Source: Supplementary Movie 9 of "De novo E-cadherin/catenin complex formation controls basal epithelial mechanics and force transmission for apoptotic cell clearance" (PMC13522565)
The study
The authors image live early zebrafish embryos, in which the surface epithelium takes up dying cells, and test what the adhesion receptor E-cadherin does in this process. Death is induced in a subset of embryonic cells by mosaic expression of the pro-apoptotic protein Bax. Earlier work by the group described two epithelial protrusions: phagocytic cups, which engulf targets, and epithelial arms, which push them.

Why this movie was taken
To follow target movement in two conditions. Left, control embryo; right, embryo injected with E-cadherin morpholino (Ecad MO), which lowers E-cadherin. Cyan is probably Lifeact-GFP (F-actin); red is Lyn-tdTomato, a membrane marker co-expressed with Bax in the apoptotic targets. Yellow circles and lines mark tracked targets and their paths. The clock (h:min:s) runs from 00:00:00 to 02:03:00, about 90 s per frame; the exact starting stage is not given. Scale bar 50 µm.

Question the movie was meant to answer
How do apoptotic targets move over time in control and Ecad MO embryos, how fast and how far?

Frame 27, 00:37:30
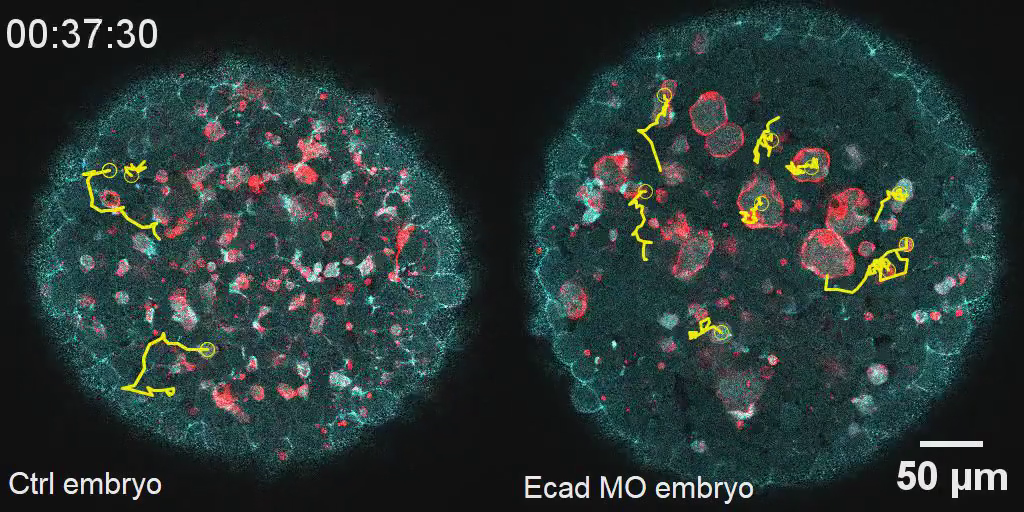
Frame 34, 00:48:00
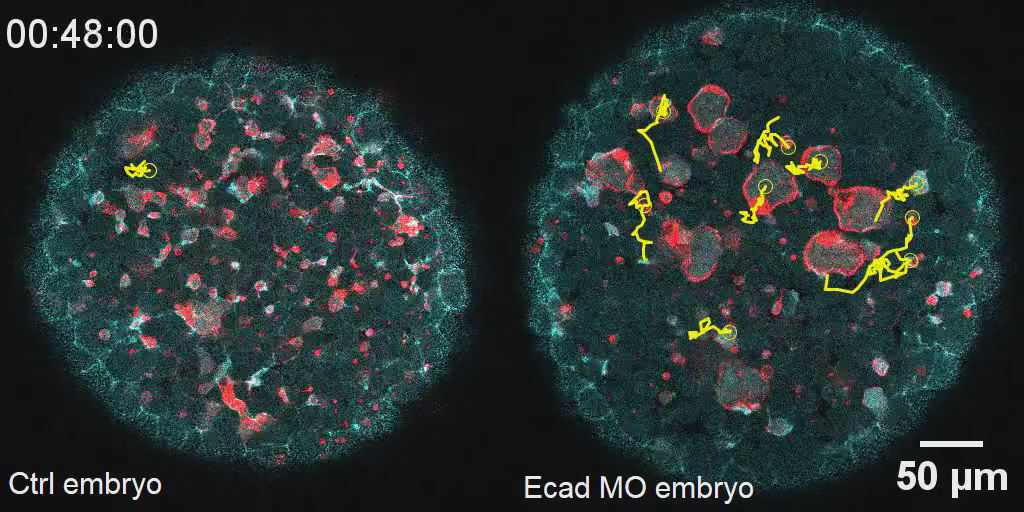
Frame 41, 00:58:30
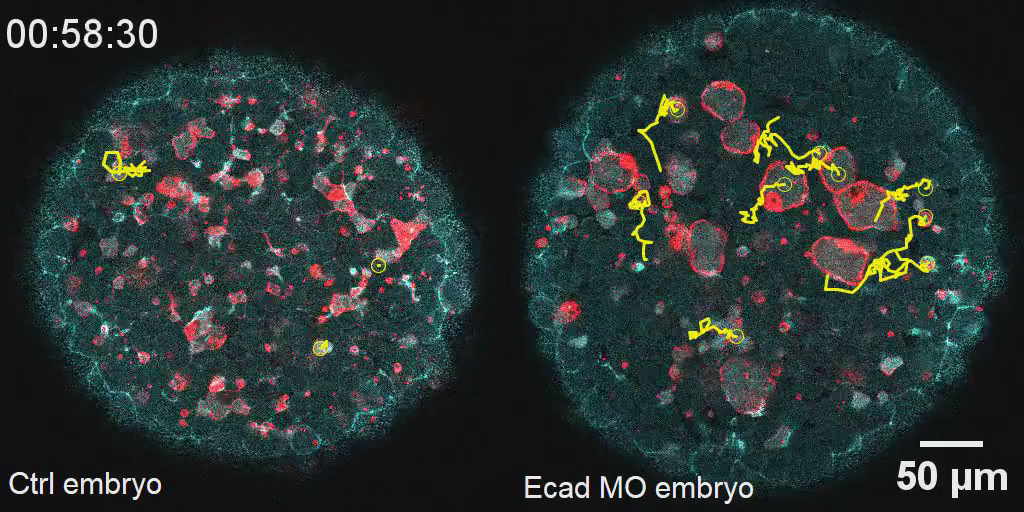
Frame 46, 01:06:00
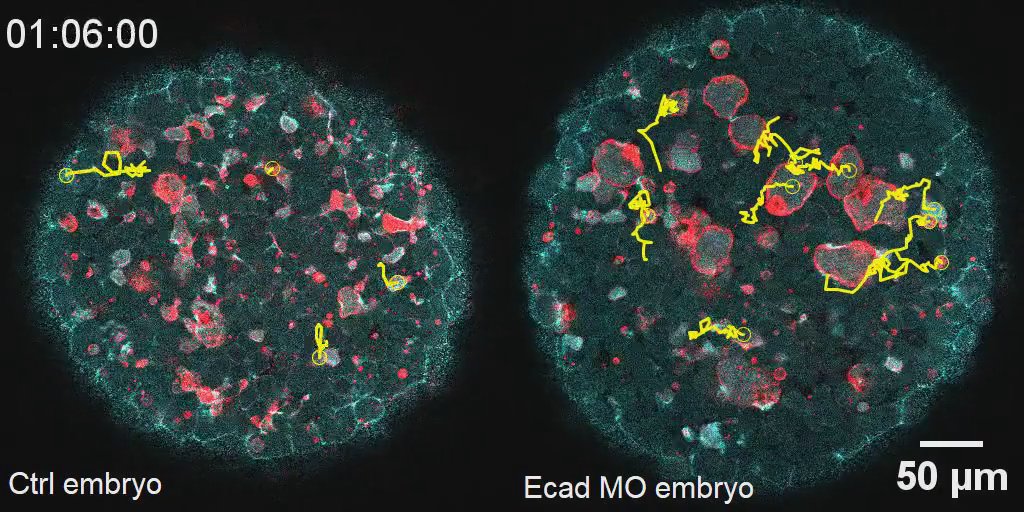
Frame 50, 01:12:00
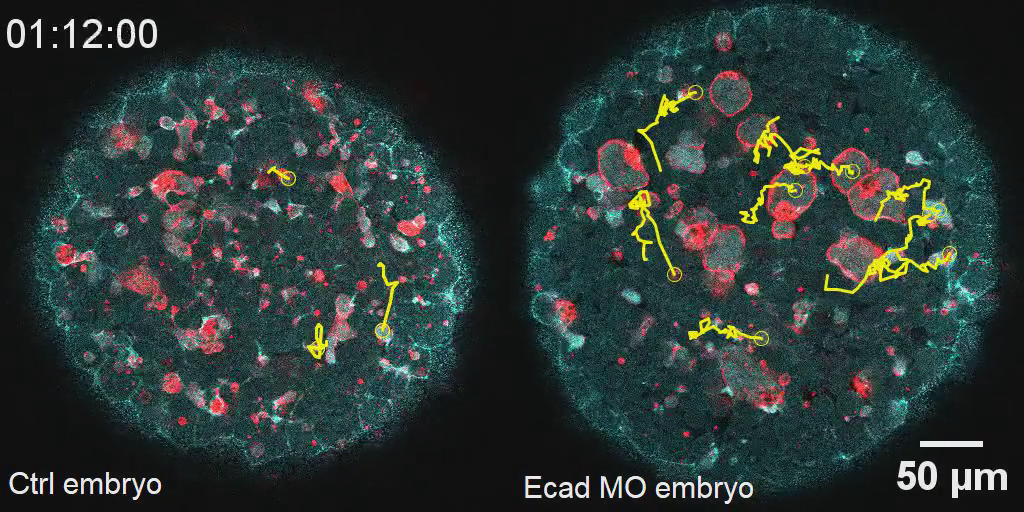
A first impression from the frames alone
Large target cells carry long-lived Lyn-tdTomato-rich inclusions with dark round cores. Seen: the large cell toward the rim keeps an off-centre, Lyn-rich patch with a small dark core in many frames from about 33:00 to 2:03:00. From about 1:39:00 the large central cell shows several dark round spots within a Lyn-rich patch. Another large tracked cell contains a rounded bright body near its lower side from about 51:00, and a smaller body stays against that side from about 1:07:30. Inference: these may be engulfed apoptotic fragments or vacuoles, which would make some presumed targets phagocytes themselves. Other readings are a perinuclear endosomal pool of the membrane marker, a condensed nucleus, or small bodies lying over the cell. These cells keep a continuous outline for about two hours, which is unusual for cells committed to fragmentation.

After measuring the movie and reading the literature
Dark-centred patches in large dying zebrafish cells
Bright patches with dark round centres are really present in at least four large dying cells of one E-cadherin-depleted zebrafish embryo, but similar ones occur in a control embryo, and nothing seen shows that these cells have swallowed their neighbours.

What cannot be tested comes first: there is no nuclear dye, z-view, acidity marker or second target colour, so the identity of the dark cores is open.

Bax makes cells die; here it is expressed in some zebrafish blastula cells together with a red membrane marker. The first reader saw red patches with dark round cores in large targets and asked whether those cells had eaten others.

The structures are seen. Cores were measured in 3 large cells and seen by eye in a fourth, in one embryo. In the rim cell, over 62 frames, red falls to 55 against a peak of 180 and cyan to 41 against about 80, with a diameter of about 8 um. The patch is present from frame 1 in 2 of the 4 cells; in the central right cell it appears late. Clear cores come after frame 1 in all 4, which fits a nucleus changing, a vacuole growing, material arriving, or movement into the plane. The small body beside the tracked cell stays outside.

The feature is not confined to E-cadherin depletion. In Supplementary Movie 10, one control embryo shows several cores in one red cluster of a lobed Bax cell, then at least two separate bodies holding a core. Its DECMA partner shows patches, mostly without clear cores. Supplementary Fig. 3H shows bright internal patches in control Bax cells. Other movies were not informative, and a second E-cadherin-depleted embryo was not examined.

My best reading, at about even odds, is the cell's own nucleus or nuclear pieces within its internal membranes. Src-family proteins can occupy perinuclear membranes, and dying blastocyst cells have broken nuclei, crowded organelles and vacuoles. Against it, the cores are not clearly shrunken, and vacuoles would look much the same.

Engulfment is less likely but not excluded. For it: the late gain in the central right cell, and the fact that the one epithelial phagosome I measured is also dark inside in both channels. Some control bodies also have ring-like profiles. Against it: no entry was seen in sampled frames, and patches exist from the start in two cells. The broader red surround of the cores is weak evidence, because these hosts are red themselves.

Long-lived large targets are already in the paper, which reports enlarged interior targets when E-cadherin is blocked or lowered. I found no discussion of the patches in the passages read; the main figures were not supplied and most supplementary pages were not viewed. What remains is a small, unidentified detail of dying cells. I score it low.

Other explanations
1. Fluid vacuoles of the dying cell: about 27%. For: round, dark in both channels, late appearance, not shrunken, near-red-free bodies in the control. Against: sit within one membrane cluster, few per cell. Not excluded.
2. Engulfed apoptotic material, making a large cell a phagocyte: about 12%. For: late gain in the central right cell (frames 62-70); a phagosome also has a dark inside. Against: patch from frame 1 in 2 of 4 cells; no entry seen; cores seen parting with the cell's own pieces in a control. The broad red surround (135 at 16 px, against 37 outside the one phagosome measured) is weak evidence, because these hosts are themselves red. Not excluded.
3. Yolk or lipid granules: about 5%; untested.
4. Bodies above or below the plane, or cores that are outside space: about 5%. Against: loss of both signals moving with the rim cell over 62 frames. No z-view.
5. Display or compression artefact: about 1%; both channels agree and it recurs in another movie.

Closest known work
PMC8085119 (opened by keyword) is the nearest: in mouse blastocysts, dead cells show condensed and fragmented nuclei, crowded organelles and more vacuoles, and over 20% of apoptotic cells lie inside neighbouring blastomeres. Same: own-cell nuclear and vacuole changes, or engulfment, in an early embryo. Differs: DNA staining and electron microscopy, other species, and healthy rather than dying phagocytes. PMC5524651 (opened by keyword): Src sits on perinuclear recycling endosomes and Fyn dimly on Golgi in HeLa cells; supports an internal pool for Src-family markers, but does not test Lyn-tdTomato in dying cells. PMC13522565 (source, opened): pictures such patches in Supplementary Fig. 3H. Left as new: only a time course of unidentified dark cores in a few zebrafish Bax cells. Seen as search openings only, not opened: PMC6695441, PMC1716176. The 2021 paper by the group was not found and is unchecked.

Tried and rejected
Core tracking drifted off target before about frame 19 (rim), before about frame 29 and after about frame 60 (left); the whole-track medians in a check include such frames, so I rely on the restricted ranges of a check. One of six control core profiles (Movie 10 frame 100) missed the core and is flat (red 30-52, cyan 75-91). The segmentation misses touching cells and has no bleaching correction; its fall from 66 to 41% cannot show absence of uptake. Only one phagosome was measured as a positive control, and its host is not red, so the ring test is weak. Entry events were looked for by eye in sampled frames only. The control half of the main movie was not scored for cores.

